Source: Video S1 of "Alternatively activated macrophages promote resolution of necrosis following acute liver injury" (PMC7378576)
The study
The authors test macrophages grown from mouse bone marrow as an injected cell therapy for acetaminophen (paracetamol) liver injury in mice, and examine the behaviour of the differently activated macrophages in culture.

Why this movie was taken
It is part of the in vitro phagocytosis assays. Bone marrow cells from C57BL/6 mice were cultured for 7 days with CSF1, then left unstimulated or polarised overnight. Three labelled panels, left to right: Naive (unstimulated); CAMs (classically activated, LPS plus interferon-gamma); AAMs (alternatively activated, IL-4 plus IL-13). Live fluorescence imaging with pHrodo bioparticles as the material to be taken up. Red: CellMask Deep Red (cells). Blue: NucBlue (nuclei). Green: pHrodo, a dye that brightens in acidic compartments; green inside cells is the readout of phagocytosis. The printed clock runs from 00:00 to 01:25 in the frames supplied, read here as hours:minutes (units are not printed). Frame interval and scale are not given.

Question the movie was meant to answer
How do the three macrophage populations compare in whether, when and how much they take up the particles?

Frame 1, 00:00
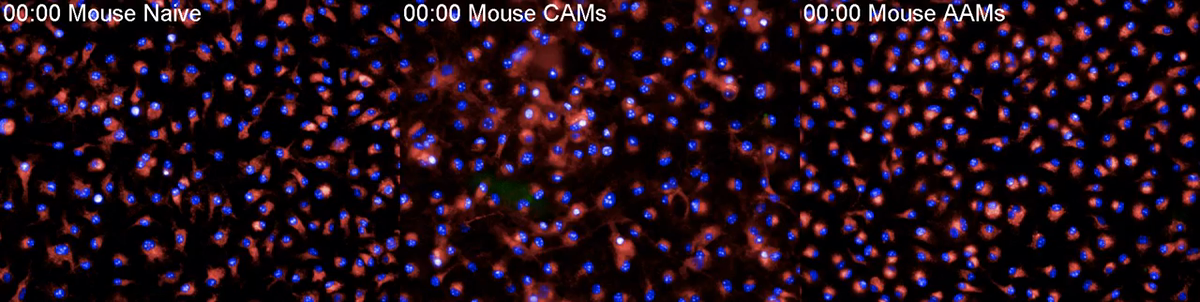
These are mouse bone-marrow macrophages, professional phagocytes matured in CSF1 and then either left unstimulated or pushed overnight toward an inflammatory (LPS plus interferon-gamma) or an alternative (IL-4 plus IL-13) state. A macrophage binds a particle through surface receptors, wraps it in actin-driven membrane and seals it into a phagosome, which proton pumps acidify as it fuses with endosomes and lysosomes. pHrodo brightens only as that compartment acidifies, so the assay reports uptake and acidification together and should lag behind engulfment. Polarisation can alter either step, even in opposite directions: in other work, interferon-gamma delayed phagosome maturation yet increased particle uptake (PMC9713710), and alternatively activated macrophages acidified their phagosomes more than inflammatory ones (PMC10456865).

At the start, almost no cells carry an acidified cargo. Naive and AAM cytoplasm lacks visible pHrodo signal, giving a clean baseline. Among the CAMs there is a diffuse, hazy patch that does not follow one cell's outline, probably a particle clump out of focus or background, and a faint signal over one or two cells that could be early uptake, adherent particles or autofluorescence.

The populations already differ in shape: naive cells mix compact bodies with drawn-out processes, CAMs are uneven, with thinly spread cells, long extensions and a crowded cluster, and AAMs are mostly compact and evenly spaced, with cytoplasm gathered beside the nucleus.

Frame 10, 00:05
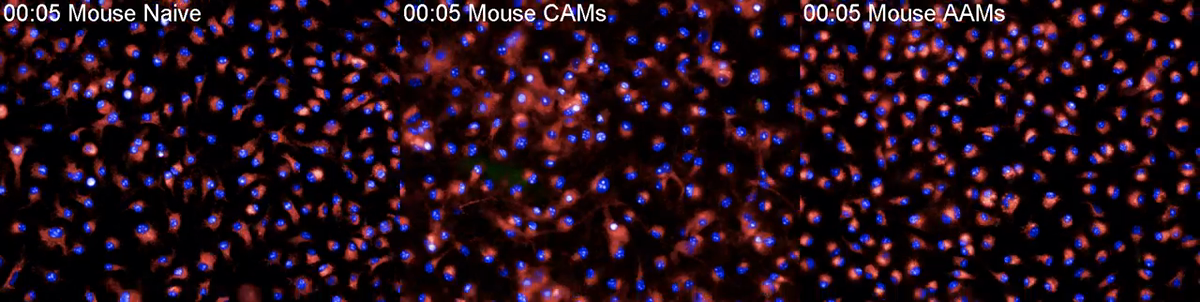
None of the three populations has yet produced a clear acidified phagosome: five minutes in, naive and AAM cytoplasm still lacks pHrodo signal, and the CAMs show no new puncta. This fits the expected lag, since particles must settle, bind, be enclosed and then acidify, but the movie cannot tell which of these steps the cells have reached.

The hazy pHrodo patch among the CAMs has dimmed slightly and still spans the space between cells, which favours out-of-focus material or background over cargo inside one macrophage. A blurred, CellMask-positive body above the CAM layer has gone, probably a loosely attached cell or debris that floated away. The macrophages otherwise keep their shapes and neighbours; their common displacement is a field shift, not migration.

Several CAM nuclei remain bright and smooth, without the usual speckled mouse chromocentres, possibly marking stressed or dying cells after inflammatory activation, though focus could contribute.

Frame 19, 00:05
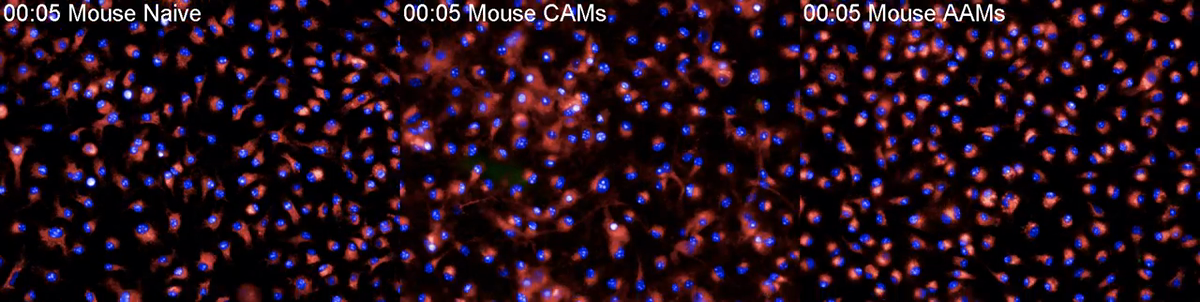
None of the three populations visibly changed: the clock still reads 00:05, and every macrophage keeps its outline, neighbours and nuclear position, so this is the same time point held on screen. It adds nothing about the speed of uptake and should not be counted as extra time without phagocytosis. No pHrodo-positive phagosome has appeared, and the faint haze among the CAMs is unchanged.

The held view does temper the earlier reading of the bright CAM nuclei as stressed or dying. Some of them keep visible chromocentres or mottled chromatin, and so are not obviously condensed, while others look smooth beside sharply speckled neighbours, which makes defocus a weaker explanation for those. One rounded CAM in the crowded cluster has a blurred nucleus and probably sits above the focal plane, perhaps loosely attached or resting on the spread cells beneath it. Its viability cannot be judged from shape alone.

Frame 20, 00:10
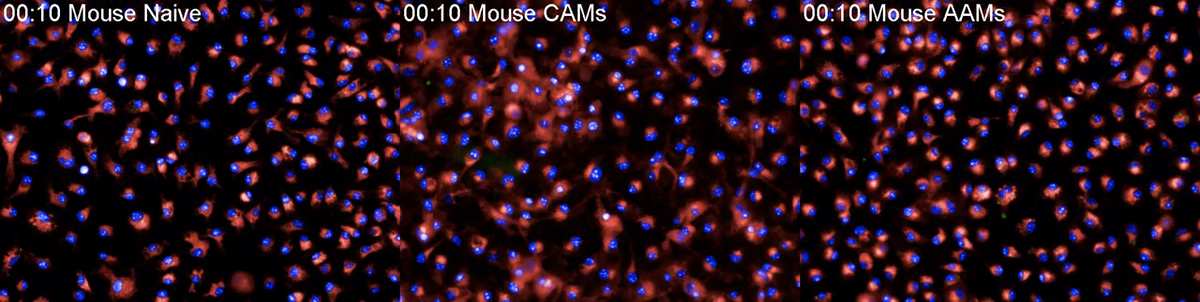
The naive macrophages now show what is probably their first acidified cargo: one cell has a few small, dim pHrodo puncta beside its nucleus, in a thin skirt of cytoplasm that was not visible on that side five minutes earlier. A membrane extension could have captured particles there and begun acidifying them, though capture itself was not seen and surface-bound particles remain possible. Faint specks also appear among the CAMs and AAMs, too few to rank the populations.

The naive cells are actively remodelling. One macrophage extends a slender process that now meets a small neighbour, while a spread cell has changed from smooth to ragged and granular, probably through ruffling or vacuole formation, with early damage an alternative.

Smooth, intensely bright nuclei with little visible cytoplasm also occur among naive cells and look pyknotic, so my earlier link between such nuclei and inflammatory activation was too specific.

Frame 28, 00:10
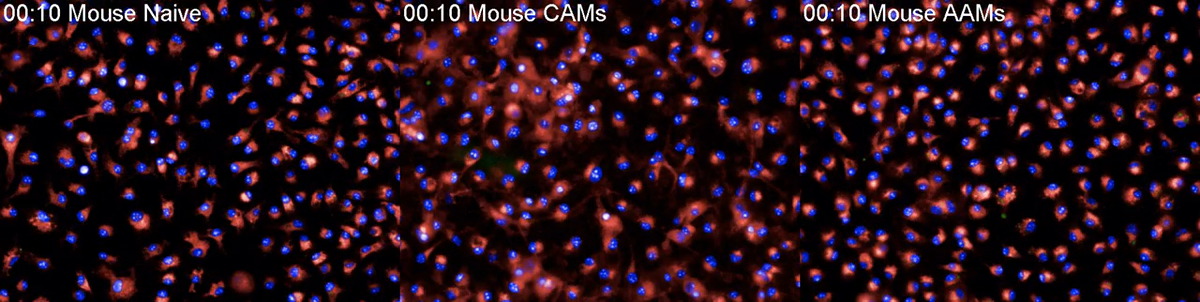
None of the three populations visibly changed. The clock still reads 00:10 and every macrophage keeps its outline and neighbours, so this is the same time point held on screen and says nothing about the rate of uptake.

The held view does help separate cargo from free particles. The clearest faint pHrodo specks among the CAMs and AAMs seem to lie in gaps beside the cells rather than within CellMask-positive cytoplasm. They are probably unengulfed particles, since pHrodo is dim but not wholly dark at neutral pH, although a very thin lamella beneath them could go unseen. They should not be counted as phagocytosis.

The crowded CAM cluster contains no distinct pHrodo puncta, and the haze beside it still crosses cell boundaries. The rounded CAM with the blurred nucleus noted at 00:05 is still there, which suggests that it is attached to the cluster rather than drifting past.

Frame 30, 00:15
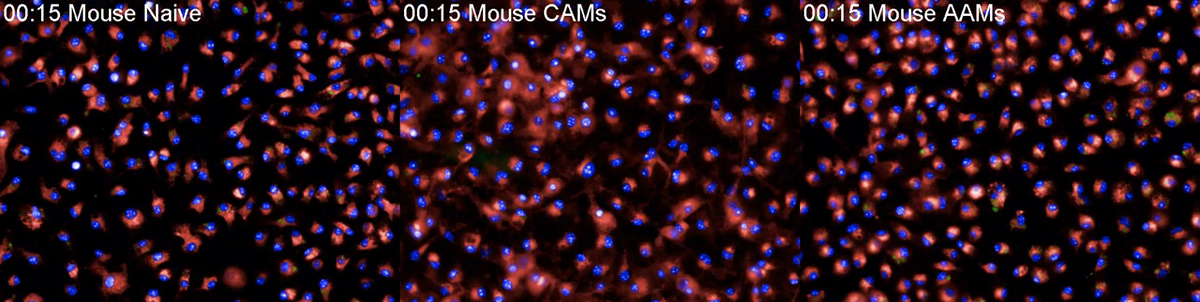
Naive macrophages and AAMs have begun to accumulate acidified cargo, while CAMs have not visibly started. Several naive cells now carry dim pHrodo puncta or mottling in the cytoplasm beside the nucleus, including one that had only a faint hint at 00:10. A growing signal within a cell's outline fits phagosomes that are acidifying, probably by proton pumping, although one punctum at a cell margin could still be surface-bound. Scattered AAMs show similar signal, including one near the panel's edge that is among the brightest. Most cells in both populations remain negative, so the onset is staggered.

The CAM haze has dimmed again and still follows no cell, with no clear puncta nearby. Slower acidification or lower uptake could explain this lag, and pHrodo alone cannot separate them.

Naive cells keep remodelling: the slender process that met a small neighbour is no longer seen there, probably retracted, while another cell has drawn out a tapered tail.

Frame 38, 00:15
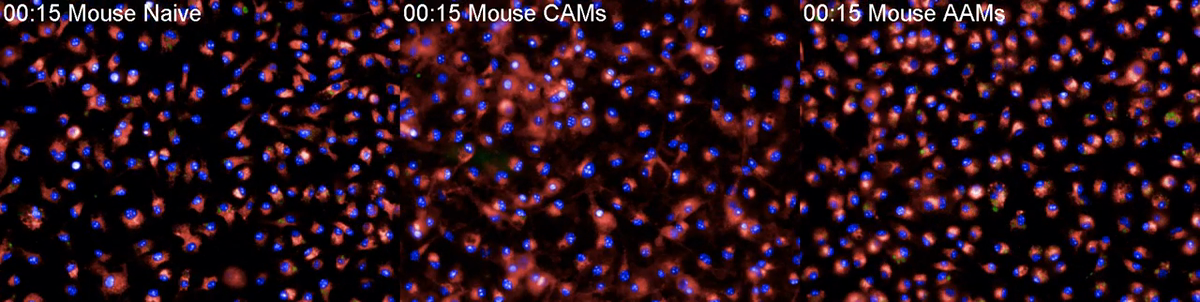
None of the three populations visibly changed: the clock still reads 00:15 and every macrophage keeps its outline, neighbours and pHrodo signal, so this is the same time point held on screen. The staggered onset in naive cells and AAMs, and the lack of clear acidified cargo in CAMs, therefore rest on one reading and need the next one to confirm them.

The held view does show that the crowded CAMs overlap as a thin, spread sheet with rounder cells among or on top of it, and no distinct pHrodo puncta lie within this sheet. Within it, one smooth, bright nucleus sits pressed against speckled neighbours. It may belong to a dying cell that others are contacting or clearing, but engulfment cannot be seen here. Such a corpse would carry no pHrodo, so this assay would miss its uptake: a dark CAM has not acidified detectable bioparticles, but it is not necessarily inactive.

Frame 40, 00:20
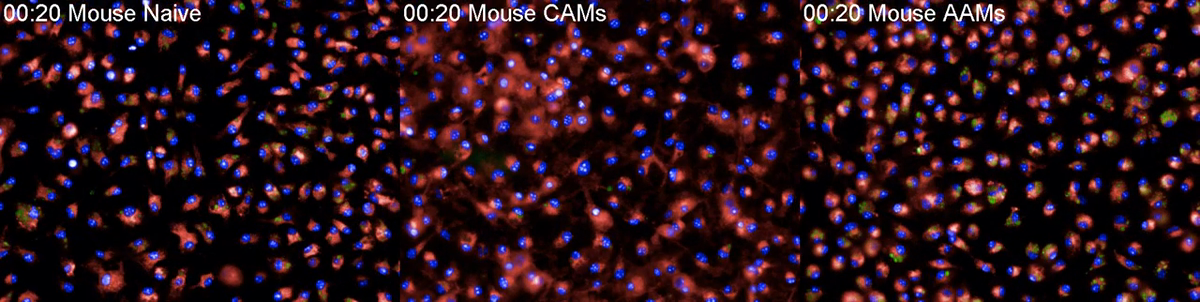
Naive macrophages and AAMs are acidifying more cargo, which confirms the onset seen at 00:15. Naive cells that carried dim pHrodo mottling have brightened in the same perinuclear cytoplasm, and previously dark neighbours have gained puncta. Both more cells and more signal per cell are therefore involved, probably as new phagosomes form and existing ones acidify. AAMs are already ahead: about 29% of them carry a clear pHrodo area, against about 15% of naive cells.

CAMs remain near baseline, with only sparse small spots and the residual haze. One compact CAM beside that haze has instead turned within five minutes into a broad, strongly CellMask-positive cell without pHrodo. Rapid spreading is possible, but ballooning with leaky membranes, which would expose internal membranes to CellMask, is as likely.

Uptake is uneven even among naive cells: a binucleate cell and a compact, rounded one remain dark while close neighbours turn positive, so local particle supply alone is an unlikely explanation. One naive cell has lost a round, CellMask-poor vacuole and now carries faint pHrodo nearby; a link is possible but unproven. A small, intensely NucBlue-bright, two-lobed body has also appeared, probably apoptotic debris that drifted in or a nucleus that condensed.

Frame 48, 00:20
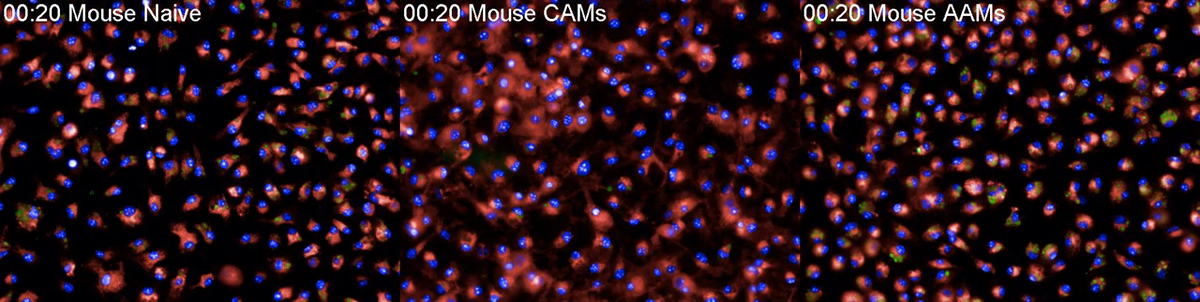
None of the three populations visibly changed. The clock still reads 00:20 and every macrophage keeps its outline, neighbours and pHrodo signal, so this is the same time point held on screen and says nothing about the rate of uptake.

The held view does show where the sparse CAM spots lie. Away from the crowded cluster, at least three small, compact CAMs carry a pHrodo spot against the nucleus or at the edge of their CellMask-positive cytoplasm. These are probably the first acidifying phagosomes in this population, although the spots at cell margins could still be bound to the surface. The larger, spread CAMs around them, including one with a branched process, remain dark. CAM phagocytosis therefore looks sparse and delayed rather than absent, and may be limited to some cells. Whether these spots brighten will help separate cargo from stuck particles.

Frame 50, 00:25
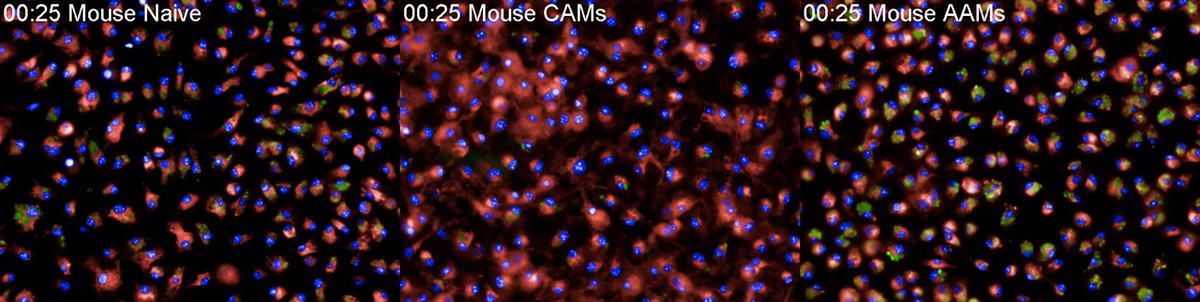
Naive macrophages and AAMs are now in a fast loading phase, with phagosomes acidifying in many cells at once. In individual naive cells, dim pHrodo mottling has become strong signal within five minutes. One elongated macrophage has filled the lobe opposite its nucleus, where CellMask is weak, probably because packed cargo displaces cytoplasm. A large spread cell has also gained scattered puncta, which suggests new uptake as well as maturation of older phagosomes.

A small pHrodo-positive body between naive cells changed little over the same interval, as expected if brightening needs an acid phagosome. It is only weak support: five minutes is short, and an attached thin process could go unseen.

AAMs have gained most broadly. About 60% now carry a clear pHrodo area, against about 29% of naive cells, and their mean signal per cell is roughly double. CAMs still have only sparse small spots in a few cells, so their lag is widening.

One naive cell with little cargo has abruptly become broad, hazy and more CellMask-positive, while its neighbours stay compact and load; this may be early failure or rapid spreading. The binucleate and rounded naive cells remain dark, so their non-response persists despite positive neighbours.

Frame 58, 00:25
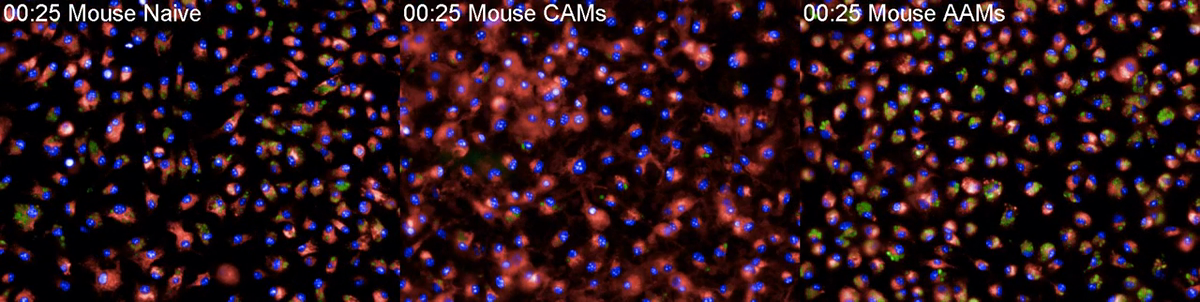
None of the three populations visibly changed. The clock still reads 00:25 and every macrophage keeps its outline, neighbours and pHrodo signal, so this is the same time point held on screen. The lead of AAMs over naive cells, and of both over CAMs, rests on the same reading as before.

The held view does show which CAMs take up particles in and around the crowded cluster. Faint pHrodo lies in or against a few compact cells with speckled nuclei, and one small cell at the cluster's edge has a distinctly brighter spot pressed against its nucleus. The broad, flattened CAMs, many with pale, smooth nuclei and evenly spread CellMask, have no clear cargo. Inflammatory activation has therefore probably left a mixed population, in which the spread cells are less phagocytic, slower to acidify or in poor health. Thin, spread cytoplasm could also make weak signal harder to detect.

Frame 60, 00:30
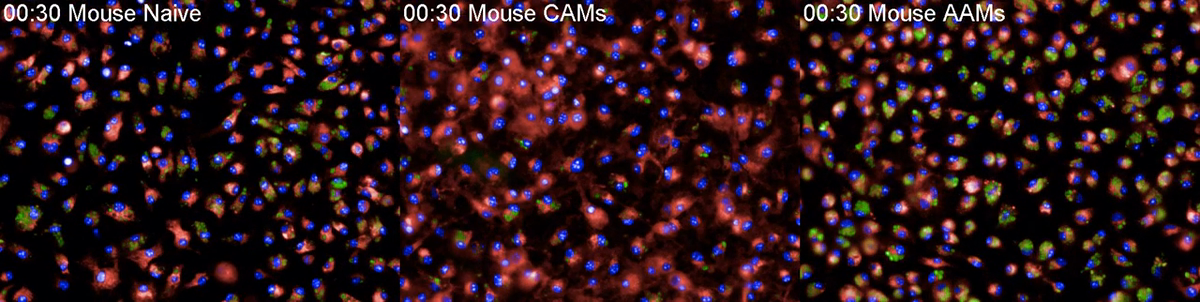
The AAMs are still loading quickly and keep a clear lead, with about 74% carrying a clear pHrodo area against 44% of naive cells. pHrodo has brightened in cells that were already positive and has appeared in weak ones. Much of the signal sits in round, clustered lobes beside the nucleus, as expected if several cargo-filled phagosomes gather there and keep acidifying. One small AAM, until now almost dark, gained a distinct spot as its elongated neighbour pulled away, so these cells move while processing cargo.

The rise is not uniform. One AAM lost its compact bright spot and kept only dim puncta, through dispersal, a pH shift or cell movement out of focus. A spindle-shaped AAM and a pointed one remain nearly dark among loaded neighbours, so IL-4 plus IL-13 has not made every cell equally phagocytic.

In a few compact CAMs the pHrodo spots seem stronger and stay with their cells, which supports internal cargo, while the spread CAMs remain dark.

A few poorly loaded cells swell instead. An AAM at the panel's edge and a CAM near the branched one each become broad and CellMask-bright within five minutes, and the naive cell that broadened at 00:25 widens further. Failing membranes are a likely cause in all three populations, though rapid spreading is not excluded.

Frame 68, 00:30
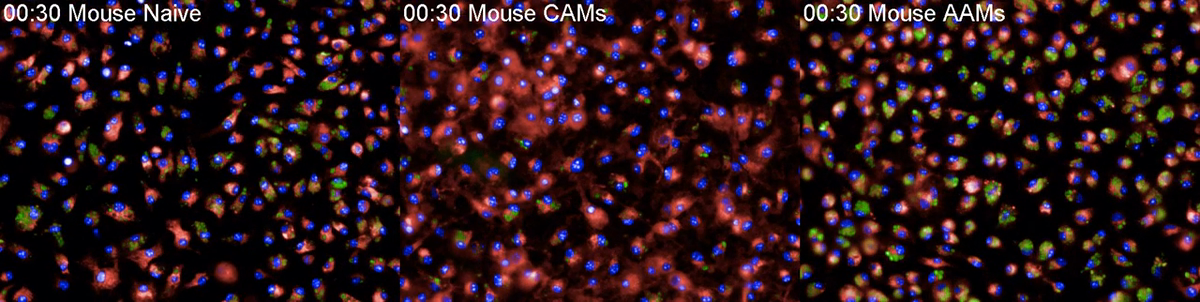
None of the three populations visibly changed. The clock still reads 00:30 and every macrophage keeps its outline, neighbours and pHrodo signal, so this is the same time point held on screen and says nothing about the rate of uptake.

The held view does bear on why CAMs lag. A few compact CAMs with speckled nuclei hold one or two strong pHrodo spots tight against the nucleus or at the narrow end of the cell, while dim particles lie in gaps nearby. At least some CAMs can therefore probably acidify cargo well, which argues against a complete block and points towards fewer cells taking up fewer particles. Slower acidification in the rest remains possible, and a large clump would also look bright.

Some broad, dark CAMs seem to contain two nuclei, but one is often sharp and the other blurred, so these are more likely overlapping cells than fused ones.

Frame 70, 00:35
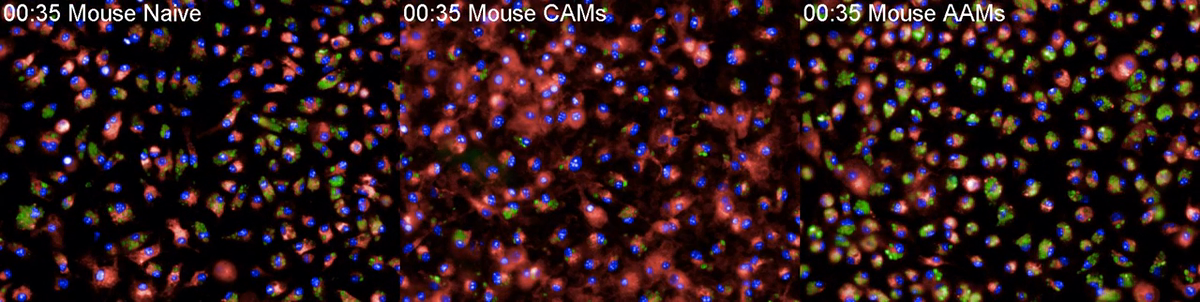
AAMs go on acidifying cargo, but cells are also failing in all three populations. At 00:30 one AAM was compact, with a speckled nucleus and pHrodo-positive cytoplasm. Five minutes later, at the same spot, it is broad and hazy, with local CellMask nearly doubled, a smaller, smoother nucleus and almost no pHrodo. A naive cell with a chain of pHrodo puncta has done the same. Ordinary spreading would not erase acidified cargo, so the likeliest explanation is lytic death: the cell balloons, its membrane leaks, the pH gradient collapses and CellMask reaches internal membranes. In pyroptotic mouse macrophages, lysosomal acidity fades 6 to 9 minutes before the membrane ruptures and the nucleus then rounds and condenses (PMC6294780), a similar sequence, although nothing here identifies the pathway. Loss of pHrodo can therefore mean death rather than digestion or release of cargo.

A dark CAM has also filled out into a broad, lobed, CellMask-bright sheet with a paler nucleus. It had no visible cargo to lose, so carrying acidified cargo is not required for this change. Some broad, dark CAMs are thus probably failing cells rather than stable, spread ones.

Compact CAMs keep responding: one that had barely a speck now carries pHrodo along both sides of its cytoplasm. AAMs still lead.

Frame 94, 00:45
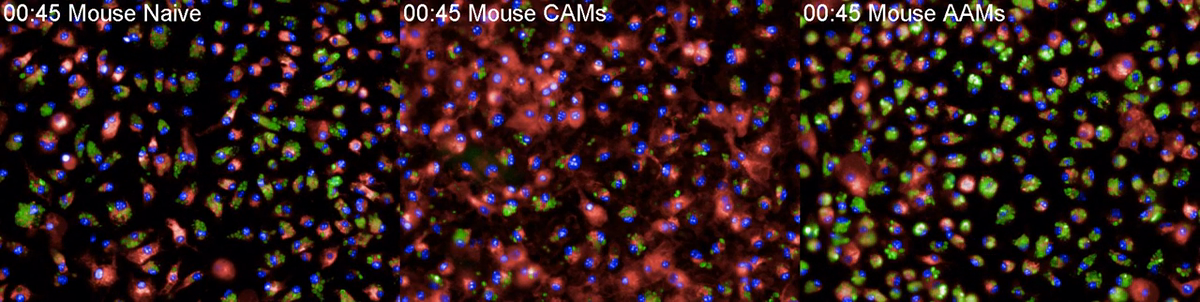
AAM loading continues, but several touching AAMs probably lose integrity together. At 00:35 an arched sheet of them still held pHrodo patches under weak CellMask. By 00:40 they and a neighbour above formed one broad, ragged patch with stronger CellMask, smooth nuclei and only faint pHrodo, and at 00:45 they look much the same. A sudden switch then a stable state fits lytic death, with phagosomal pH collapsing as membranes leak, better than gradual digestion. IL-4 can also drive macrophage fusion, so the shared outline could be fusion, but this would not by itself erase acidified cargo. Damage may pass between neighbours, though a shared local stress is equally possible.

A compact, CellMask-bright AAM nearby also swells into a round, hazy cell, while heavily loaded AAMs close by survive and brighten, so cargo load alone does not explain the failures. Naive cells show it too: by 00:45 the rounded, CellMask-bright one has begun to put out a smooth balloon, and a drawn-out process on another has filled into a smooth sheet without pHrodo.

The order holds, but the gap to naive cells is closing in relative terms: signal per cell rises by about 57% in naive cells and 45% in AAMs. CAMs gain as well, and about a third now carry a clear pHrodo area.

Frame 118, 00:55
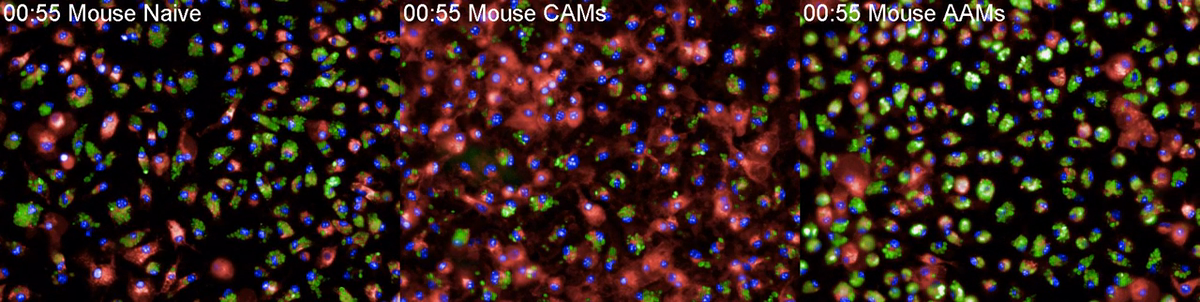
The AAMs keep loading and keep losing individual cells. By 00:50 a small AAM beside the large ballooned cell, pHrodo-positive at 00:45, has lost nearly all its pHrodo and gained strong CellMask that blends into its ballooned neighbour. By 00:55 another AAM, packed with grape-like pHrodo lobes five minutes earlier, has become a broad, CellMask-positive cell with about a fifth of its signal, and a loaded AAM at the top of the ragged patch has joined it. Losing so much acidified cargo in one step fits membrane rupture and pH collapse better than digestion. Heavy loading therefore does not protect a cell, though heavily loaded survivors show it is not enough to kill one. Contact may spread damage, but this is unproven.

Such failure is not unique to AAMs. By 00:50 a naive cell beside the rounded one loses its puncta and becomes broad and CellMask-bright. By 00:55 a compact CAM without visible cargo swells abruptly, its CellMask nearly doubling.

Late responders partly offset the losses: two AAMs with little cargo gain puncta beside their nuclei. CAMs are now the fastest gainers in relative terms, up about 54% per cell against 31% in naive cells and 23% in AAMs. Nearly half carry a clear pHrodo area, but the spread ones stay dark and the ranking holds.

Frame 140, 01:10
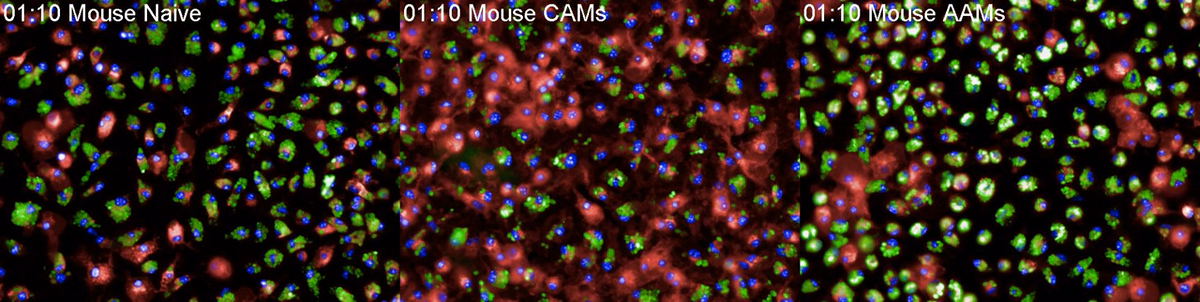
AAMs keep acidifying cargo, but two more near the large ballooned cell probably die by lysis, at separate times. The first, packed with pHrodo at 00:55, has by 01:00 become a flat, CellMask-positive sheet with an intact-looking nucleus and no cargo signal. The second holds an arc of pHrodo puncta until 01:05. By 01:10 it has lost them, its body is ragged and CellMask-bright, and a smooth, faint balloon bulges from one side. Such a balloon fits swelling of a failing plasma membrane, with phagosomal pH collapsing too, and makes digestion or fusion less likely.

A loaded naive cell fails in the same way: between 01:05 and 01:10 it loses nearly 90% of its pHrodo, gains CellMask and puts out a smooth balloon. The CAM that swelled at 00:55 also develops a smooth, round balloon.

A heavily loaded AAM lying between the AAM failures stays pHrodo-bright throughout, so being next to a dying cell is not enough to kill. Nor is every swelling fatal: the compact AAM that became round and hazy at 00:40 is compact again by 01:00.

The ranking holds but narrows. Signal per cell rises by about half in naive cells and in CAMs, and by about a quarter in AAMs. Because dead cells lose their signal, total pHrodo now understates uptake, most of all in AAMs.

